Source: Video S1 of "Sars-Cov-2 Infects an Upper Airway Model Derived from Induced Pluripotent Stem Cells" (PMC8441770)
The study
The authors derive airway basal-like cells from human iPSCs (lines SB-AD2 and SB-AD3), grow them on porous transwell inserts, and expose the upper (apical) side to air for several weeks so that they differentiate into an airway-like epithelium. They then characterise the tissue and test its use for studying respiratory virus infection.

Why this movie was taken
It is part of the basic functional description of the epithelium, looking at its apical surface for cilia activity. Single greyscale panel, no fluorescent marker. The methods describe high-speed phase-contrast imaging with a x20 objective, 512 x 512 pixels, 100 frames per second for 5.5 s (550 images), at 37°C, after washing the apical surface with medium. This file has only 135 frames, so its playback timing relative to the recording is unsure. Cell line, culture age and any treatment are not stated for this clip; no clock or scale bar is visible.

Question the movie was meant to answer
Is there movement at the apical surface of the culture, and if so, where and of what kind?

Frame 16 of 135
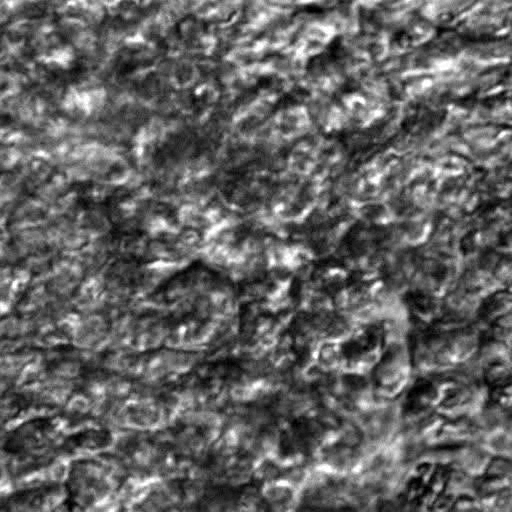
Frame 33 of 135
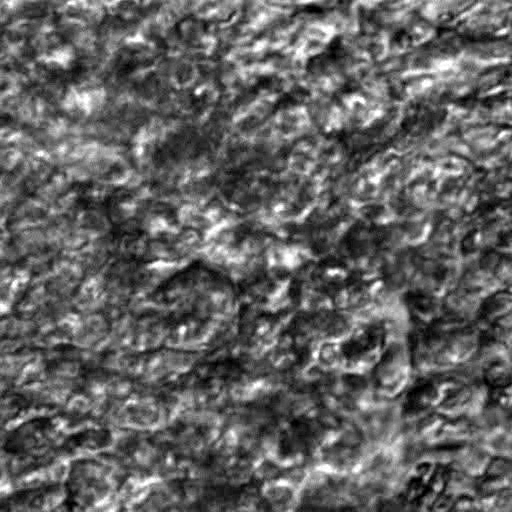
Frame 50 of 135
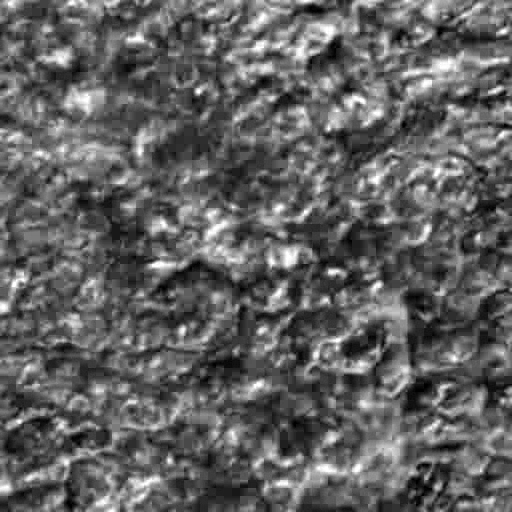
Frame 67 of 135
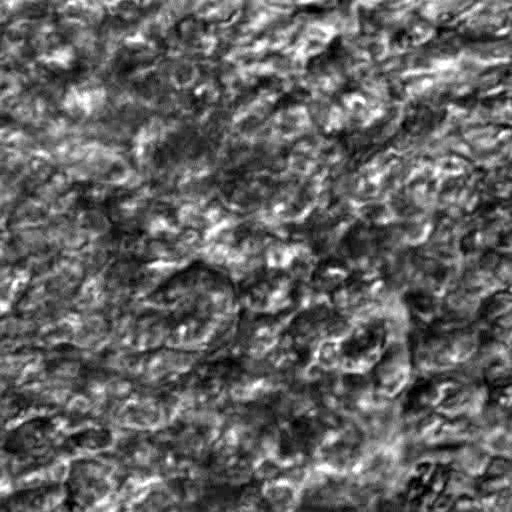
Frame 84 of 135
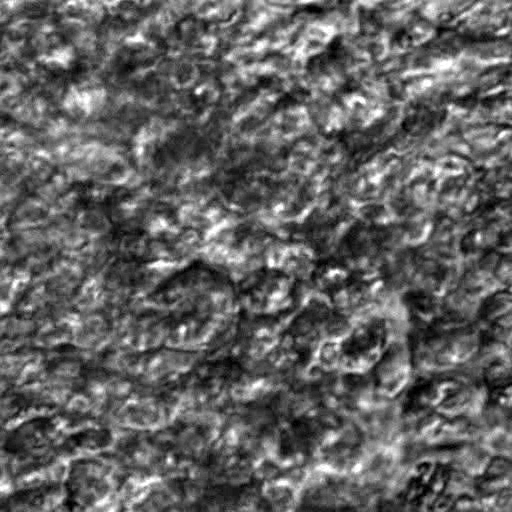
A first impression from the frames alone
Surface material turns as a sheared swirl whose inner part rotates farther than its rim. The notes find one-sense rotation about a quarter of the field wide, averaging three to four degrees, with a larger angle nearer the centre and stationary cells outside. This is very slow beside strokes repeating every two to three frames. The recognised beating body lies off-centre, so simple pushing at the rim by that tuft does not obviously explain faster turning inside. A soft layer anchored at its edge and driven from several sides or from beneath would fit. Recoil after the wash or a twisting contraction of the cells below could also do it. In human bronchial cultures ordered beating drives circular mucus flow (PMC5799192); that cilia do so here is inference.

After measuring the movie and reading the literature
Slow mucus-like swirl beside beating airway cilia
In one clip, one patch of soft material on a lab-grown airway surface slowly turns in a single direction around a spot next to beating cilia while the surrounding tissue stays still, probably because cilia stir a small piece of mucus, though this was not tested.

What caused this motion cannot be tested here: there is one swirl in one clip, with no inhibitor, beads, labels or second movie. What can be said is that a patch of soft surface material really turns slowly while its surroundings stay still. Of 222 quiet (non-beating) tracks that moved, 215 go counter-clockwise. Rotation is about 4.5 degrees, against at most 0.28 at 26 other sites treated the same way, and field drift is under half a pixel. Periodic jumps from compression do not explain it.

The loop is not equally well shown all round. Quiet texture turns on the left and below and weakly at the lower right, but the right-hand side is still (0.09 +/- 0.15 degrees). Across the top and upper right only beating pixels can be followed, and they turn the same way.

The claim that the inner part turns farther than the rim holds in a narrower form. Averaged over quiet tracks the angle is flat near 4 degrees from 20 to 50 pixels, then falls to 0.2 outside. The middle exceeds the rim in all four sectors that can be compared, but the innermost zone exceeds the middle in only two. Much of the steep inner rise seen over all pixels comes from beating pixels. Synthetic rigid and sheared rotations were told apart by the method.

The first reader placed the beating body at the edge. In fact a beating patch covers a quarter of the swirl, on its upper right, and reaches close to the centre. Material there is carried up and left, the direction needed to turn the swirl. Local cilia stirring a loose, edge-held piece of mucus is therefore the simplest reading, at about 70%. Mucus, anchoring and drive are all inferred. Quiet texture turns steadily, which speaks against recoil, but the beating pixels speed up and then slow, which does not fit steady drive unless tracking fails there. Three other patches beat about as strongly with almost no drift, so beating alone is not sufficient.

The paper uses the clip only to show motile cilia and does not report rotation. Its Fig. 2C contains a still of a larger mucus spiral. Cilia-driven swirls from 10 micrometres to the whole dish are already described in human bronchial cultures (PMC5799192), and a model predicts small local ones at low ciliary density. What is left as new is one-sided detected beating with a sheared outer zone in one iPSC-derived culture: a modest new case of a known behaviour.

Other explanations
1. Elastic recoil or settling after the wash (about 12%). For: slowing in the beating pixels. Against: quiet texture does not slow. A relaxation longer than the clip is not excluded.
2. Twisting contraction or migration of cells below (about 10%). Against: stationary surroundings at 80-95 px (0.2 deg), and a speed near 1 um/s if a pixel is about 0.3 um and the clip about 5 s (both inferred), far above usual epithelial migration (established knowledge). Contraction can be that fast and there is no membrane label.
3. Other or mixed causes, for example fluid currents from cilia outside the patch (about 7%).
4. Tracking, compression or drift artefact as the whole explanation (about 1%): excluded by centre-optimised null sites, other beating patches, two methods, synthetic tests and visible movement. It may still account for part of the angle in beating pixels.
Within the best explanation, hidden cilia under the gel on the left and bottom cannot be excluded, so drive from one side only is not established.

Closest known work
Nearest: PMC5799192 (passages opened). Human bronchial cultures; cilia drive one-sense swirls with radii from 10 um to the whole dish, in either direction, with size growing with ciliary density. Same: local, steady rotation on a partly ciliated culture. Different: there the cilia under the swirl are arranged circularly and mucus turns as a rigid body in many cases; here detected beating is on one side and the outer zone is sheared, in iPSC-derived tissue.
PMC7242329 (passages opened): model with small localised swirls at low ciliary density and short-range shear near ciliated elements.
PMC4975472 (passages opened): mucus 'hurricanes', local ones 'routinely observed'; rotational velocity about linear with radius.
PMC10661087 and PMC5596833 (search listing only): mucus held by goblet-cell mucin; a lead for anchoring.
Left as new: only the one-sided detected beating with a sheared outer zone, in one iPSC-derived culture.

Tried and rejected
- Field drift or key-frame jumps as the cause: rejected.
- Direct first-to-last matching: unreliable in the upper part; replaced by stepwise tracking.
- One rigid rotation for the whole patch: accounts for only about 40-45% of the motion.
- Smooth rise of angle to the centre: not consistent once beating pixels are removed; 2 of 4 sectors.
- 'Rigid core' as a firm claim (my first draft): weakened, since sectors differ from 2.5 to 7.9 deg inside 30 px.
- Beating body only at the rim: rejected.
- Absolute frequency and speed: no trusted frame interval or scale.

